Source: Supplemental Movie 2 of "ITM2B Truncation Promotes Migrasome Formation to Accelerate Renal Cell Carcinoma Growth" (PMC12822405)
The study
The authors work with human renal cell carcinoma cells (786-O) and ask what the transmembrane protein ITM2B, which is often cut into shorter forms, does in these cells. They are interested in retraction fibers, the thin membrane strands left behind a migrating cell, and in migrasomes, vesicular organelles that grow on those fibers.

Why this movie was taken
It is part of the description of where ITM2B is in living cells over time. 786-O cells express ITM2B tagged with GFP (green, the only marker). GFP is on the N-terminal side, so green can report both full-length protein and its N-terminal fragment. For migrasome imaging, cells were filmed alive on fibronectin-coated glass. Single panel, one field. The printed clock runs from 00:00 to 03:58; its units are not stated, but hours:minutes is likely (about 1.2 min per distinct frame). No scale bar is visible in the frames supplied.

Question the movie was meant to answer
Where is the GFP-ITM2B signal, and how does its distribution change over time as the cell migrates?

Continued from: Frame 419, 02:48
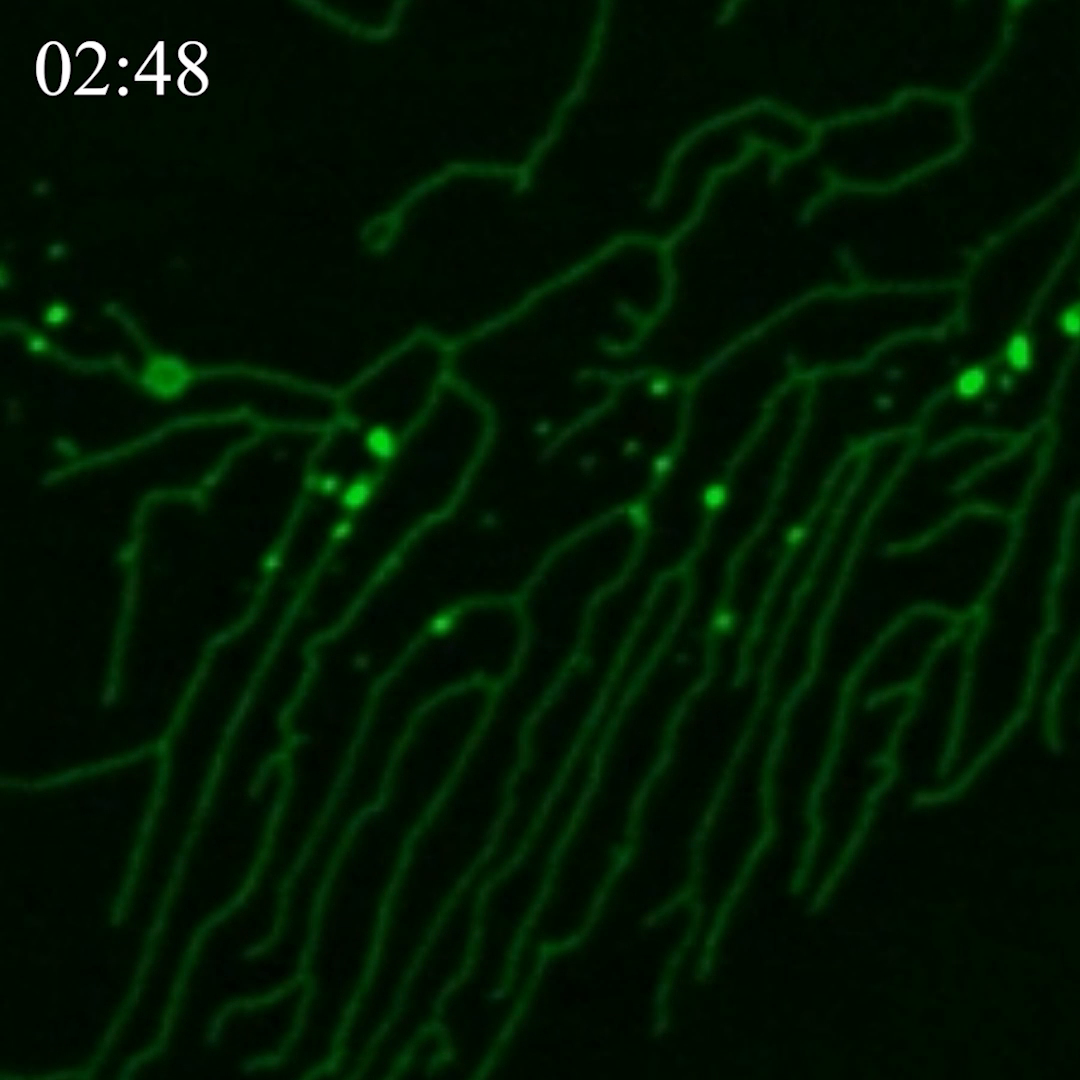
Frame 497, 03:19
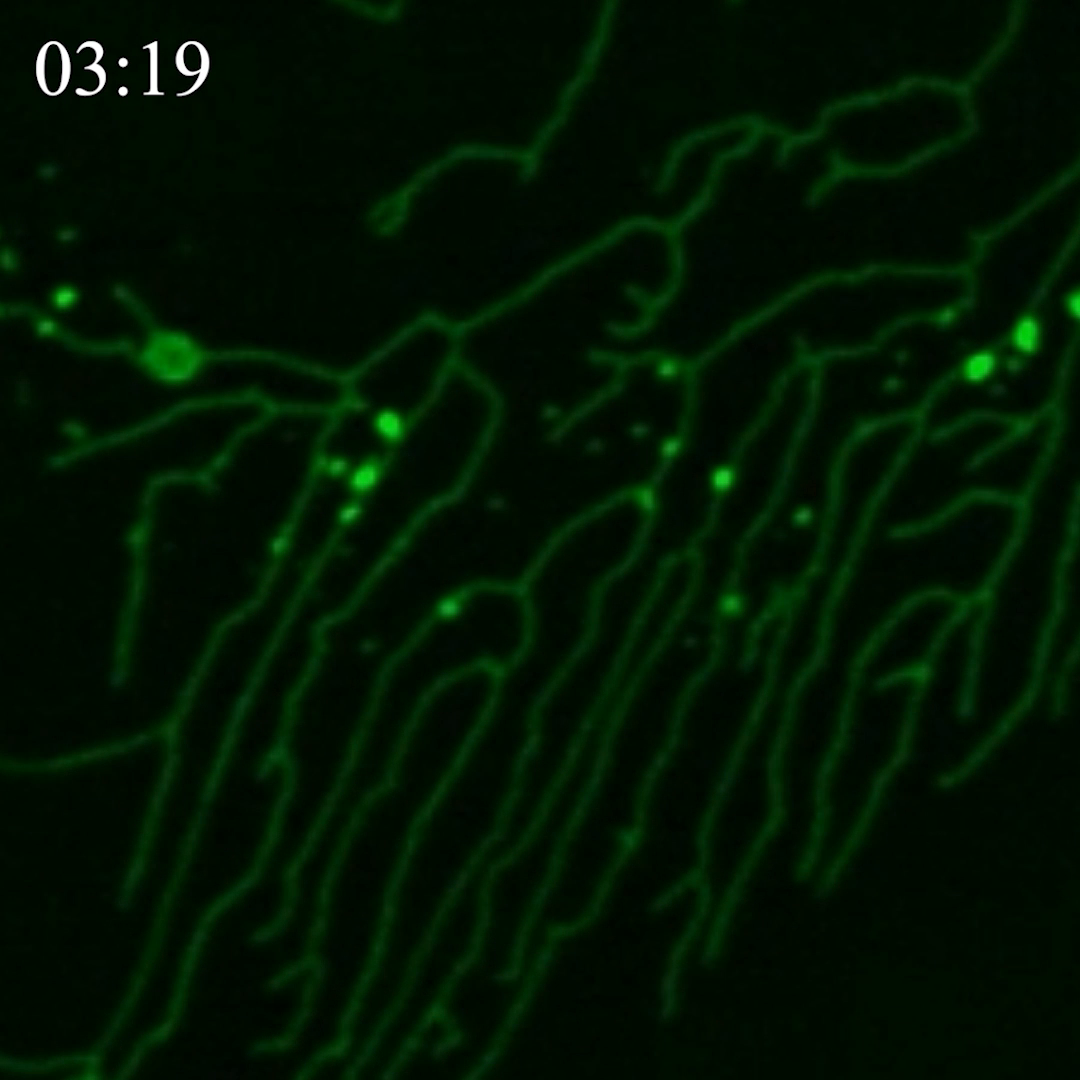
The migrasome-like bead at the branch point resumed swelling, mostly between about 02:54 and 03:05, then levelled off about a fifth wider. It now shows an ITM2B-positive rim around a dimmer centre, as expected for a vesicle with ITM2B in its membrane. Because the cell body has already gone, the bead probably draws membrane from its attached fibers and takes up fluid, though neither is visible. Nearby puncta have not clearly enlarged.

The fiber network is also still under tension. From about 03:01 the upper junction of one long fiber in the central bundle slid down its neighbour, and by about 03:07 that upper stretch was lost and the loose end had recoiled, later bunching into a small tangle; it probably detached or broke under tension. A punctum that had sat on or beside that stretch stayed in place once field drift is allowed for, though it dimmed as the fiber left, so it is probably anchored to the fibronectin independently of the fiber. Several short side branches shortened, and two upper strands drew together.

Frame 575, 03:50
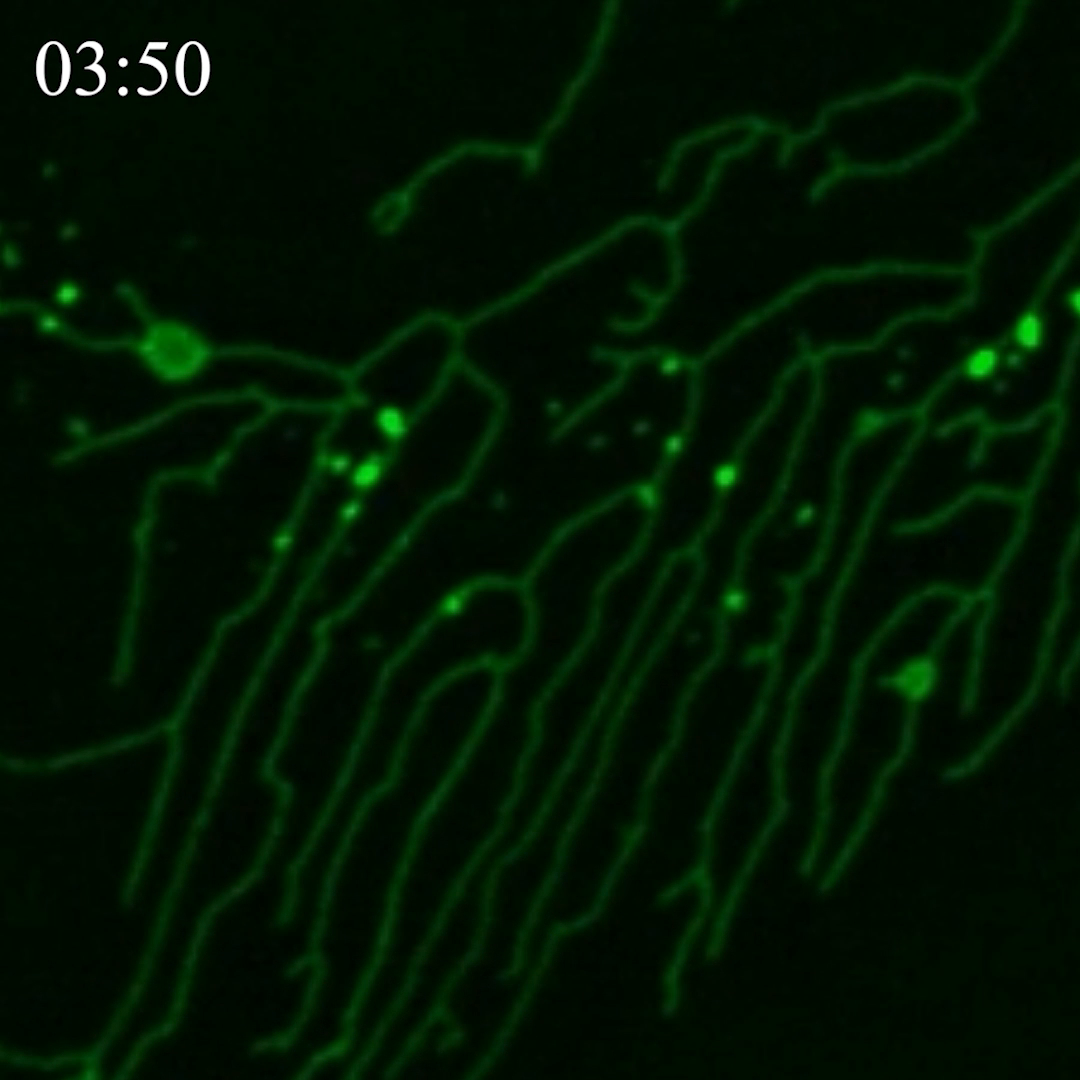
A second migrasome-like body is growing on the fibers long after the cell left, so swelling is no longer confined to one site, as I said at 02:48. At a side-branch junction in the sideways-drawn fibers, membrane thickened from about 03:20 and rounded into an ITM2B-positive bead by about 03:40, still enlarging slightly at 03:50. Its side branch now looks like a stub, but the branch tip did not move: the bead spread outward over the branch base. The branch therefore did not retract, though its covered membrane was probably incorporated. This supports junctions as favoured sites, though one marker cannot show what recruits or stabilises the membrane there.

The first bead also kept widening, by roughly a tenth, while its centre dimmed further, as an enlarging vesicle with labelled membrane would.

Swelling is not always steady: a nearby fiber corner bulged from about 03:27, was largest near 03:43 and then fluctuated, probably as membrane moved to and fro along the fiber. In other cells, swellings on retraction fibers can form and shrink back [PMC9950420].

The recoiled tangle resolved into short stubs. The bright anchored puncta neither swelled nor moved appreciably, so most ITM2B-rich spots are not growing migrasomes.

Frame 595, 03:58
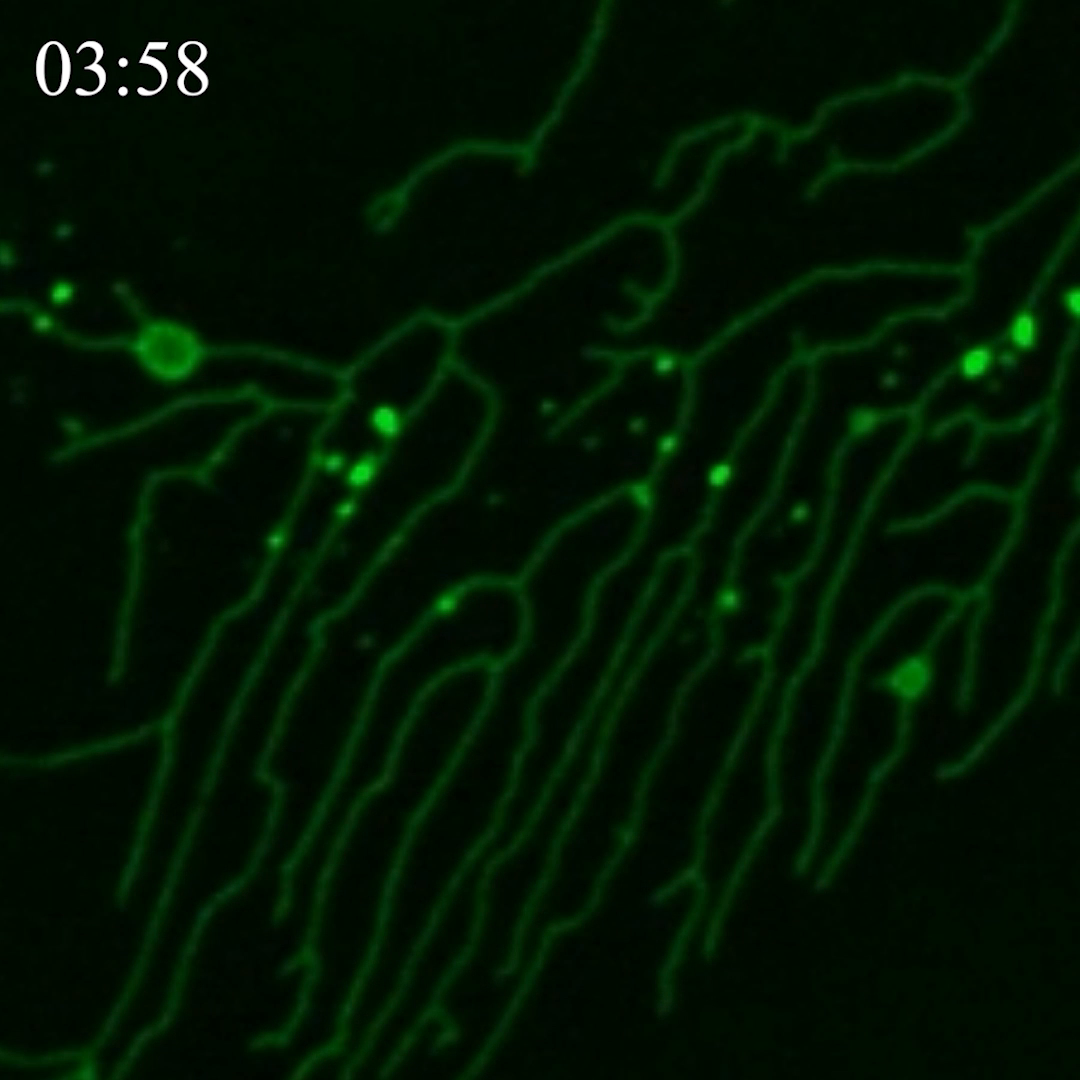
The network the cell left behind is now mostly quiet: once field drift is allowed for, the ITM2B-positive fibers, their junctions and the bright anchored puncta keep their layout. Both migrasome-like beads persist without clear growth. The first still shows an ITM2B-positive rim around a dimmer centre, and the second keeps its short stub, so membrane supply and tension are probably close to balance there for now.

The exception is the bulge at the fiber corner, which shrank almost to fiber width at about 03:54 and had swollen again by 03:58. Such a reversible swelling probably exchanges membrane with the fiber and has not been stabilised as the two beads have.

Over the whole movie, the cell drew GFP-ITM2B in its surface membrane out into retraction fibers, and ITM2B remained in two bodies that swelled at fiber junctions. Some bright ITM2B clusters were simply left on the substrate. That places ITM2B, or its N-terminal fragment, in migrasome-like membranes, but does not show whether it helps form them.

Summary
A 786-O cell moving over fibronectin pulls its rear away from remaining adhesions and draws plasma membrane into retraction fibers, which carry GFP-ITM2B. At 00:00 ITM2B marks the cell's margins and many bright puncta and clusters. The flank then withdraws steadily. By 00:55 there is a fiber array, its newer segments bending toward the retreating edge. The lower end narrows rapidly at about 02:02–02:08 around a tip that holds until about 02:10, probably through its last adhesions. A lobe pushes back into view at about 02:18–02:24, and the cell body leaves the field by about 02:42.

The fibers keep most of their layout but remain under tension: side branches shorten, and one stretch slides and is lost between about 03:01 and 03:07. Swelling is local and comes in phases. A bead at an outer branch point is small at 01:22, clear by 01:52, pauses, swells again at about 02:54–03:05, and widens further by 03:50, roughly doubling its 01:22 diameter. A second forms at another junction from about 03:20 and is round by about 03:40. Both resemble migrasomes, which probably fill with fiber membrane and fluid. A third swelling, at a fiber corner, shrinks and refills. Most bright puncta never swell.

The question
The movie answers this clearly for location and partly for interpretation. GFP-ITM2B starts in the surface membrane and in puncta and clusters (00:00), extends into retraction fibers as the cell withdraws (00:55), and stays in the abandoned network (02:16). It is in the two swelling bodies, with a rim around a dimmer centre in the first (02:16, 03:19, 03:58). Some puncta are left on the substrate, while others travel with the edge.

With one marker, the movie cannot prove that the bodies are migrasomes, show that ITM2B is enriched beyond the extra membrane there, separate full-length protein from N-terminal fragments, or show that ITM2B drives their growth.

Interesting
1. Many ITM2B puncta hold their place as the cell passes over them, then neither move nor swell. They could be ventral, surface-anchored membrane or older deposits. Their immobility is well supported; their identity is not. TIRF imaging with integrin, endosome and migrasome markers, plus surface labelling of unpermeabilised cells, would separate these.

2. The second bead grows after the cell body has left the field, so growth may need only local membrane and stored components. I am confident of the timing, but its fiber might still reach a cell out of view. Cutting the fibers by laser and following TSPAN4 together with ITM2B would test this.

3. Swelling favours junctions, where beads may take in side-branch membrane, but not always in the same way. The first bead's spur withdraws into it at about 01:42–01:46, whereas the second bead spreads over the base of a branch whose tip stays fixed. In the adjoining field (Supplemental Movie 3), further junctions swell while some of their arms shorten, which supports the idea. Whether tension drives this is a guess. Releasing tension by laser cutting, or photobleaching the bead and branch separately to trace membrane flow, would test it.

